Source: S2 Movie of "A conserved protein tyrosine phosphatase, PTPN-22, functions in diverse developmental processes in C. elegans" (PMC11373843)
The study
The authors came to PTPN-22, the worm relative of human PTPN22, through a genetic screen on molting (shedding of the old cuticle). They use genetics, proximity labeling and imaging of tagged protein to ask where it is found and what it does.

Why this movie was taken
It is part of the description of where PTPN-22 is found. It is a timelapse of an L4 larva; no mutant background or treatment is given. Green is PTPN-22 fused to GFP (the text describes a CRISPR-tagged endogenous PTPN-22::EGFP). The paper notes that the cuticle can also give green autofluorescence in such worms. Imaging in the paper was by spinning-disc confocal with a 100x objective; whether this movie was deconvolved is not stated. Single panel, one channel, 21 frames, no labels; frame interval, total duration and scale are not given.

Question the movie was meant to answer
How is PTPN-22 distributed in the region imaged, and does that distribution change over the recording?

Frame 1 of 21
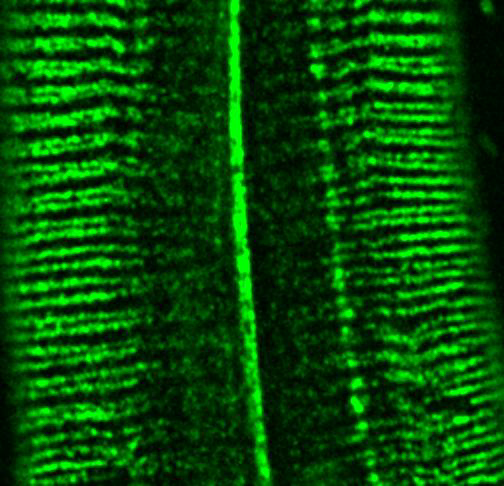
The C. elegans epidermis is a thin sheet, much of it one large syncytium called hyp7, with a row of seam cells along the left and right sides. Its apical surface secretes the collagen cuticle, which is ridged into circumferential annuli. In other studies of L4 larvae, actin bundles in hyp7 run circumferentially and line up in parallel as the molt approaches, while the seam carries longitudinal bundles (PMC9401183). PTPN-22 removes phosphate from tyrosines and came out of a molting screen, so its position in this layer bears on which structures it could act on. The movie asks where the endogenous tagged protein sits and whether it moves.

At this moment the signal is strongly ordered. Granular bands, many closely paired, run circumferentially through the epidermis on two flanks, consistent with hyp7 organized in register with the annuli or with cortical bundles beneath them. Between the flanks lies a zone of faint puncta crossed by one continuous longitudinal line. The line is probably the narrow apical strip of the seam: in the paper's z-stack of another L4, a matching line lies at the outer edge of a chain of spindle-shaped cells with nuclei, as seam cells would be. The faint zone would then be lateral hyp7, and the banded flanks the dorsal and ventral sides. A beaded line on one side of the seam lies several band spacings away, too far to be the border of so narrow a strip. With no membrane, junction or actin marker, these identities are inferred.

Cuticle autofluorescence could contribute, especially to the annular bands and the smooth line, so not all of this pattern can be credited to PTPN-22. One frame cannot show turnover or the stage of the molt.

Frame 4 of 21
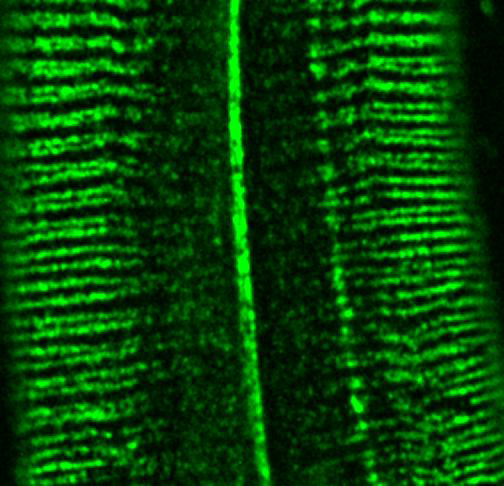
PTPN-22 and any autofluorescent cuticle contributing to the signal hold essentially the same arrangement over this interval. In the epidermis, the paired bands, individual beads within them and gaps between them persist in place, as do the smooth longitudinal line and the beaded line beside it. This suggests anchoring to a stable scaffold or cuticle. Exchange of molecules at fixed sites could continue unseen, since that would need photobleaching to detect.

The faint puncta between the bands and the central line are less reproducible. They might be mobile vesicles or a dilute cytoplasmic pool, but such weak spots could equally be noise, so no directed traffic can be claimed.

Hemidesmosomes are another candidate for the bands. In other studies these epidermal attachments connect the dorsal and ventral epidermis to the cuticle over body-wall muscle and are missing from the lateral epidermis (PMC10010689), and their apical receptor MUP-4 forms parallel stripes (PMC10526450). They too would hold position, so stability alone cannot separate them from actin bundles or annular cuticle.

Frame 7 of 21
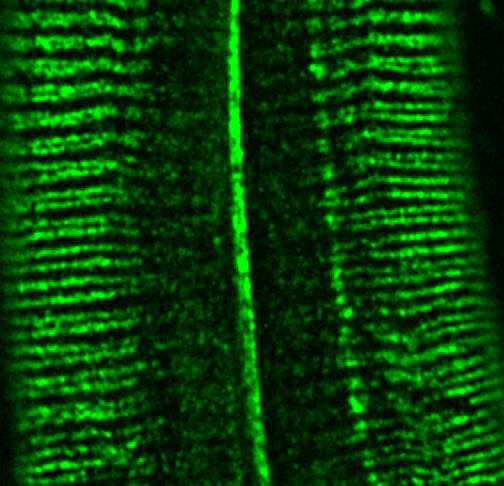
PTPN-22 and any autofluorescent cuticle remain in the same arrangement in the epidermis, extending the stability already seen. On both flanks the paired bands keep their spacing and internal beads, including one especially bright bead. The longitudinal line neither splits nor spreads, and the beaded line keeps its larger clusters. The epidermis shows no sign of remodelling its bands or shedding cuticle here, but with the frame interval unknown this could mean seconds or much longer.

The earlier doubt about the faint puncta needs narrowing: at least one small spot beside the longitudinal line stays put in every frame of this interval, so it is unlikely to be random noise. It may be a tethered PTPN-22 cluster or a fixed autofluorescent spot. Most of its dim neighbours still flicker without a traceable path, so their behaviour gives no evidence of vesicle transport.

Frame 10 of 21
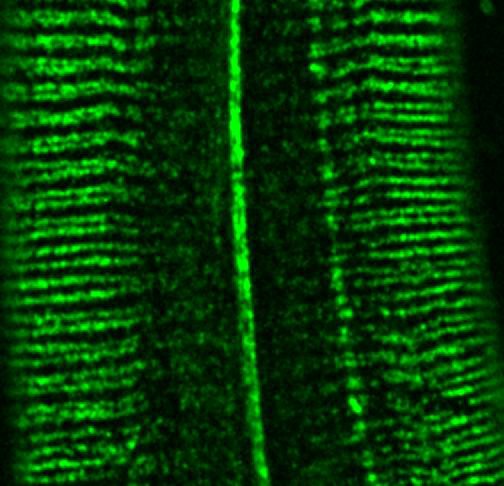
PTPN-22, with any autofluorescent cuticle, keeps its large-scale order in the epidermis: the circumferential bands, the longitudinal line and the clusters of the beaded line all persist. The tissue is not perfectly still, however. On the flank opposite the beaded line, the bands creep together along the body axis by less than a tenth of the spacing between neighbouring bands, while the bands beside the beaded line stay put. A coherent, one-sided creep probably reflects a very slow bend or relaxation of the body, since trafficking of PTPN-22 would not carry whole bands along with their beads.

Within that framework no single site clearly loses protein. The whole field fades slowly, most simply by bleaching, and individual beads vary around that fade by about a tenth in either direction, as they did earlier. The brightest beads stay bright. The few that dim by about a quarter are no more than this scatter would give, so noise or small focus changes are enough to explain them.

The small spot beside the longitudinal line also weakens slightly without moving, so the earlier argument for a tethered cluster holds for its position but not clearly for its amount. A faint streak near it comes and goes, which favours focus over assembly. The epidermis shows no wider redistribution.

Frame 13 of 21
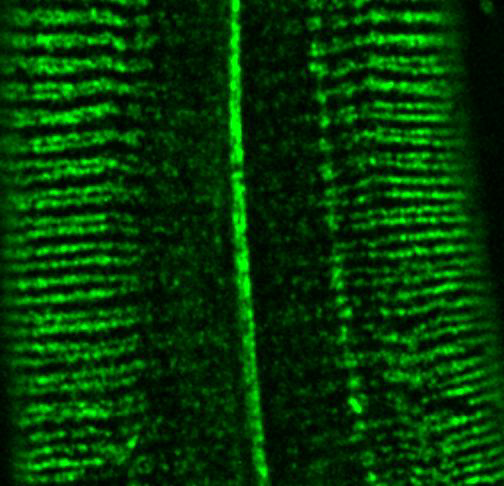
PTPN-22, with whatever autofluorescent cuticle contributes, keeps its arrangement: the paired epidermal bands hold their spacing, broken ends and gaps, and the beaded line keeps its row of clusters. The flank opposite the beaded line continues its slow creep along the body axis, reaching about a sixth of the spacing between neighbouring bands since the start, and its beads travel with their bands. This much positional memory probably reflects binding to a stable structure, although it says nothing about how quickly individual molecules exchange there.

Clusters in the beaded line vary in brightness without changing their order, and one bright cluster becomes more like its neighbours. The streak beside the longitudinal line strengthens slightly and weakens again, so small focus changes remain the simplest explanation.

The longitudinal line has fixed dim notches. The clearest is as deep here as at the start and neither widens nor opens, so it is a lasting feature of the line and no evidence of a break. If the line is the seam's apical strip, the notch could mark a boundary between neighbouring seam cells or a gap in a cortical bundle, but without a junction marker that is a guess.

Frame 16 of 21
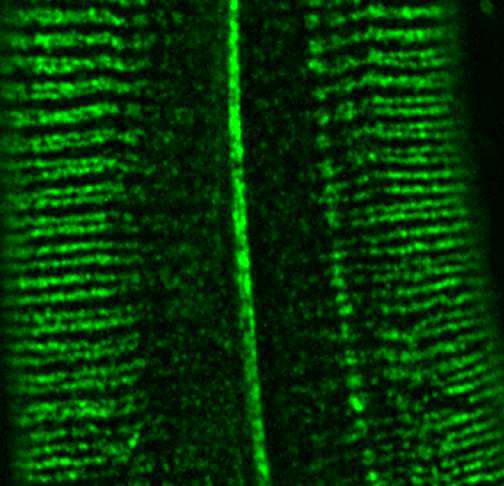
The epidermis has deformed slightly, carrying the labelled pattern along the body axis without rearranging it. On the flank beside the beaded line, the bands slide together by about a third of the spacing between neighbouring bands at one end of the imaged region and less than half that at the other, mostly in the last step. Clusters in the beaded line shift the same way but less, the longitudinal line less again, and the opposite flank barely moves, so the movement falls off across the body as well as along it.

Such graded, one-sided motion probably reflects a small body bend or a change in muscle tension beneath that flank, since body-wall muscle is known to be linked through the epidermis to the cuticle (PMC10010689). PTPN-22 trafficking would not be expected to move a whole set of bands together. Beads and gaps travel with their bands, which supports attachment to a shared structure, but actin, hemidesmosomes and autofluorescent cuticle could all move this way. The main notch in the longitudinal line stays distinct and shifts with the line, which shows that the line itself is carried along and is not breaking.

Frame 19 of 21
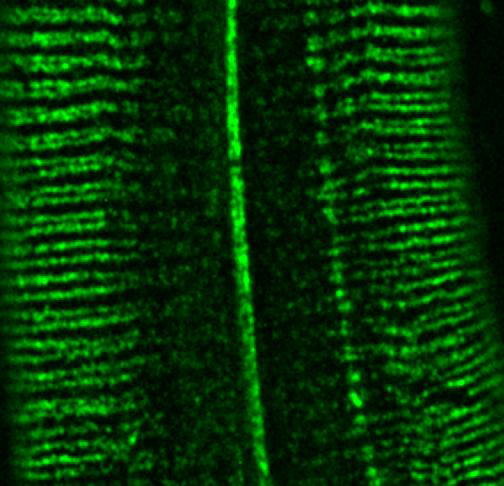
The epidermis continues to deform gently, carrying PTPN-22 and any autofluorescent cuticle with it. Bands on the flank beside the beaded line slide up to another third of the spacing between neighbouring bands, in the same direction along the body. The end of that flank that lagged before now moves the most, so it is catching up. The beaded line, the longitudinal line and the opposite flank follow by successively smaller amounts. Slow body bending or changing muscle tension that spreads along the flank still fits best, although slight drift of the animal could contribute.

The movement tests the attachment further: a patch where bands fork and run irregularly keeps its branching as it shifts, and the brightest cluster in the beaded line keeps its elongated shape. The whole scaffold therefore seems to move, with no sign of PTPN-22 redistributing along it. Faint rounded patches near the band ends change without a traceable path, so they are not evidence of vesicles.

The notches in the longitudinal line remain and are displaced with it, so the line slides lengthwise as part of the same deformation and shows no breakage.

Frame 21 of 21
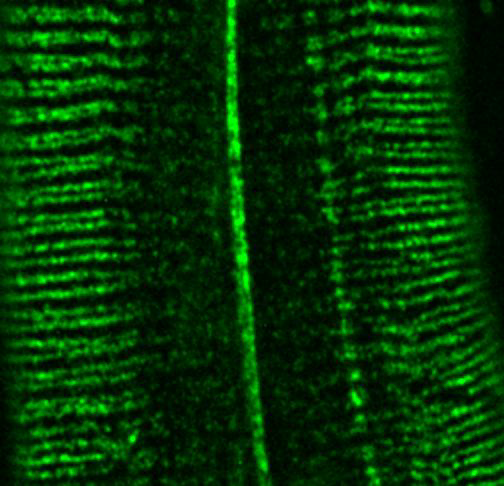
PTPN-22, together with any autofluorescent cuticle, ends the recording in essentially the same epidermal pattern it began with. The bands creep only slightly further along the body axis, by less than a tenth of the spacing between neighbours, so the deformation has nearly run its course or paused. Both flanks now move by almost the same amount, so slow drift of the animal could account for this last step as well as bending could. The opposite flank keeps its paired bands and their blunt ends, and a bright spot at its inner edge also persists.

The brightest cluster of the beaded line keeps its compact, elongated form to the end, and its neighbours keep their order. Sites along this line therefore hold their identity even though their brightness fluctuates.

Overall, the movie shows a lasting arrangement with small local fluctuations and no resolvable long-range transport. That fits PTPN-22 being held at a cortical or attachment scaffold, but an untagged control and actin or hemidesmosome markers would be needed to separate it from cuticle and identify that scaffold.

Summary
The epidermis links body-wall muscle to the cuticle. In other studies, hemidesmosomes lie in this layer over dorsal and ventral muscle and are absent laterally (PMC10010689), and L4 cortical actin in hyp7 runs circumferentially (PMC9401183). Here PTPN-22::EGFP, perhaps with some cuticle autofluorescence, marks bands on two flanks, often paired and made of beads. A weakly labelled zone between them contains a smooth longitudinal line, probably the seam's narrow apical strip, and, beside one flank, a beaded line.

From frames 1 to 13 the pattern keeps its gaps and pairings. The flank opposite the beaded line creeps along the body by about a sixth of the spacing between neighbouring bands, while the other flank stays still. From frame 13 to 16, mostly in one step, and on to 21, the flank beside the beaded line slides the same way. It ends half to two thirds of that spacing from where it began. The opposite flank and the longitudinal line, whose fixed notches show its movement, end about a third to just under a half of that spacing away. The scaffold deforms or drifts together, probably through slight bending. Mean signal falls smoothly by about 30 percent, by similar proportions in bands and lateral zone, most simply by bleaching. Without a frame interval, real times cannot be given.

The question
The movie answers this partly. Signal from the PTPN-22::EGFP animal lies in circumferential bands, a smooth line, a beaded line and faint puncta (all visible in frame 1). Frames 1, 7 and 13 show that this arrangement lasts. Frames 16 and 21 show it displaced together, by graded amounts, without redistribution between structures. Beads and clusters fluctuate in brightness by about a tenth, but no site is seen to empty and no directed transport can be followed.

Stable bands do not exclude rapid molecular exchange. The scaffold's identity and the autofluorescent share remain unresolved without markers and an untagged control. With duration and molt stage unknown, the movie cannot say whether PTPN-22 relocates during molting.

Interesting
1. The bands stop at blunt edges beside the central zone, which suggests hemidesmosomes over muscle. Confidence is low to moderate. In the paper's z-stack (S1 Movie) the lateral zone is densely granular in superficial slices and smooth in deeper ones, so focal depth helps make the edge. Regular bright dots also continue along the dorsal and ventral outlines in slices through the rectum, near the midlines, where muscle attachments would be expected to end. Those dots lie beneath a thin outer cuticle line and stay with the body where that line lifts near the anus, so they are not in the outermost cuticle. A z-stack with VAB-10, a muscle marker and untagged worms would test it.

2. The beaded line appears on only one side of the smooth line, and the z-stack shows a similar row only on the side of the anus. It lies several band spacings from the smooth line, so it is unlikely to be the seam–hyp7 junction if that line is the seam. It could be the epidermal attachments known along touch receptor axons such as PLM (PMC6952388), which would put PTPN-22 at a second kind of adhesion. Confidence is low. Co-imaging AJM-1 and a mec-4 promoter neuronal reporter would distinguish them.

3. One patch of bands on the flank beside the beaded line forks and runs irregularly, and persists from frame 1 to 21. It may be a stable patterning fault, or a boundary between underlying muscle cells. Confidence is high that it persists, low on its cause. Co-imaging muscle, actin and cuticle collagen, and following the patch through the next molt, would show which layer carries it.

